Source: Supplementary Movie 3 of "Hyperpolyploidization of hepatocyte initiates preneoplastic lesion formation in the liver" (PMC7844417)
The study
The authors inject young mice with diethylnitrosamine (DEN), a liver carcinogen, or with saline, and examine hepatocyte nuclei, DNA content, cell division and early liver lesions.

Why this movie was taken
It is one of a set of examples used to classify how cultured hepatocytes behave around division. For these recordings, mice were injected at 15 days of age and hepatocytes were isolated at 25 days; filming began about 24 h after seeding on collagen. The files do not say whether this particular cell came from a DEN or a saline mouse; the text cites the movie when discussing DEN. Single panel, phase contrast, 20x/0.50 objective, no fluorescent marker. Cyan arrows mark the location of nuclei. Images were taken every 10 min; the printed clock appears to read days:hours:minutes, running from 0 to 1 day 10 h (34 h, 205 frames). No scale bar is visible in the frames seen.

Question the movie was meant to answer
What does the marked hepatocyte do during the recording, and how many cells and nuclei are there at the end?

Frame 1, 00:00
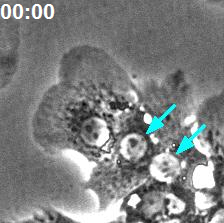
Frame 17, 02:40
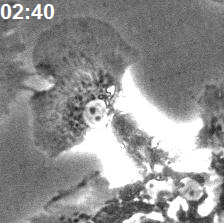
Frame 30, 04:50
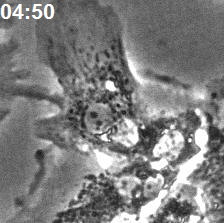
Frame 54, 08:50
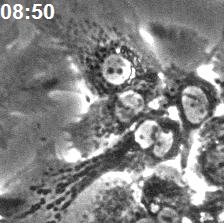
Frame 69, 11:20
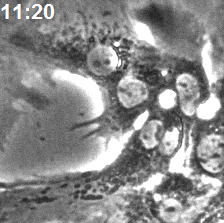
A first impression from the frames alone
Binucleate cell enters mitosis, opens a cleft between two nuclei, then loses it and appears to stay binucleate. Both nuclear outlines vanish together at 02:20. A bright cleft separates two spreading masses at 04:10-04:20, and dark cytoplasm spans it by 04:50, with no lasting border later. Known work says weaning-age binucleation usually occurs without a productive furrow, so a furrow that opens and then regresses would be a later failure step. It would also return the cell to the same nuclear number, presumably with more DNA per nucleus. The authors filmed it as an abscission-failure example, so the class is known. What is unexplained is why the furrow retreats within about 30-40 min. A chromatin bridge, weak midbody anchoring, or pulling by adhesions to the neighbour that kept spreading would all fit. Two tightly joined daughters remain possible.

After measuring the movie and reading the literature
Liver cell starts splitting, then seems to rejoin
A liver cell with two nuclei begins to divide, a gap opens between its two halves for at least half an hour and then closes, and the cell probably stays whole with two nuclei, which is what the authors already say this movie shows.

Whether the two halves truly rejoined cannot be proved in this movie. It has no membrane marker, and the brightness test failed its control: the border with an undivided neighbour is as invisible as any between the marked nuclei.

What is seen, in one cell, is this. A hepatocyte with two nuclei enters mitosis; both nuclear outlines vanish within the same 10 minutes, by 02:20, and one chromosome mass follows. The rounded cell saturates the image from 03:00 to 03:40, hiding the start of furrowing. From 03:50 to 04:20 a bright gap crosses the whole measured width between the two new nuclei; it breaks up at 04:30 and is gone at 04:40 and 04:50. The furrow therefore lasted at least 30 minutes and perhaps 80-100, not simply 30-40.

Later evidence is mixed. For one cell: a neighbour's nucleus moves away, while the two marked nuclei finish edge to edge for the last five hours. All three cells captioned as abscission failures (Movies 3, 4, 5) show a first-division cleft that is lost; Movie 2 shows none, and true daughters in Movie 1 and in Movie 5's second division end with a border. Against: when I measured every frame from 28 to 170, bright material crossed nearly all lanes between the nuclei in 16 of 143 frames. It looks like vesicles and nuclear edges, but vesicles along a shared border between two daughters would look similar. For the first hours one marked nucleus was also closer to the neighbour than to its partner. I put regression at about 75%, joined daughters at about 22%.

On DNA, nuclei entering mitosis have already copied theirs, so each new nucleus should hold about what each held just before; gain is relative to the earlier G1 (inference). Areas are about 1.2 times larger afterwards, which measures neither DNA nor cause.

The event is in the source paper. Its caption calls it abscission failure giving one binucleate cell, Methods define the class by furrow regression, Figs 1i and 5e count it, and Fig. 5 and Supplementary Fig. 5 propose overactive AURKB at the midbody. Earlier work reported such refusion in 28 of 526 wild-type mouse hepatocytes, and human organoids link late regression to lost midbody anchorage. What remains is a small note: two of the three filmed failures started with two nuclei. Those are selected examples and give no frequency. The cause of the retreat is untested here.

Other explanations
Two closely joined daughters, about 22%. For: bright blobs between the nuclei in frames 52-65 and 113-140 could be a bile canaliculus along a shared border, a notch appears in frames 150-157, and real borders can be invisible here. Against: blobs disperse, and in frames 174-205 the nuclei touch with only a thin dark line between them, unlike the bright border between Movie 5's true daughters.
Only a rounding halo, no furrow, about 3%. For: saturation in frames 19-23. Against: two dark bodies with a slit in frames 26-27, no such slit in Movie 2.
Causes (chromatin bridge, weak midbody anchoring, adhesion pull, AURKB hyperactivity): none can be tested in this movie; no bridge is resolved.

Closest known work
PMC7844417 (source, opened): same movie, class and definition.
PMC5740157 (nearest independent-data paper opened): cultured hepatocytes from 3-week-old mice; daughters still joined by the furrow fuse back into a binuclear cell in 28 of 526 wild-type (5.30%) and 126 of 717 Per-null (17.5%) cells; bridge 20-40 min normally, 1-4 h in failures; seen regardless of previous ploidy inferred from nuclear size. Differs: Per mutation rather than DEN; the filmed case described starts from a single nucleus.
PMC11090133 (opened): human organoids; furrow regresses late with lost membrane anchorage to the midbody; binucleate cells enter M phase and give two to four nuclei. Differs: human, fluorescent reporters.
PMC5125678 (not opened): TGFbeta-induced cytokinesis failure.
Left as new: nothing beyond noting that 2 of the 3 filmed abscission-failure cells (Movies 3 and 5) began binucleate.

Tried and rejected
Brightest-barrier path as proof of fusion: rejected, it misses a known border. Lane measure in all frames 28-170 to show that no border returns: it did not show that, since bright blobs cross at least 95% of lanes in 16 of 143 frames. Nuclear area as a sign of DNA gain: about 1.2 times, with failed outlines in frames 1 (one nucleus), 6, 54 (one), 75, 142 (one) and 205 excluded, and some kept outlines imperfect. Nuclear centres were placed by hand. Corrected from the first draft: neighbour barrier 44-122 (not 144), Movie 5 barrier 133-192 (not 210), area ratio 1.2 from all usable frames (not 1.3 from two).

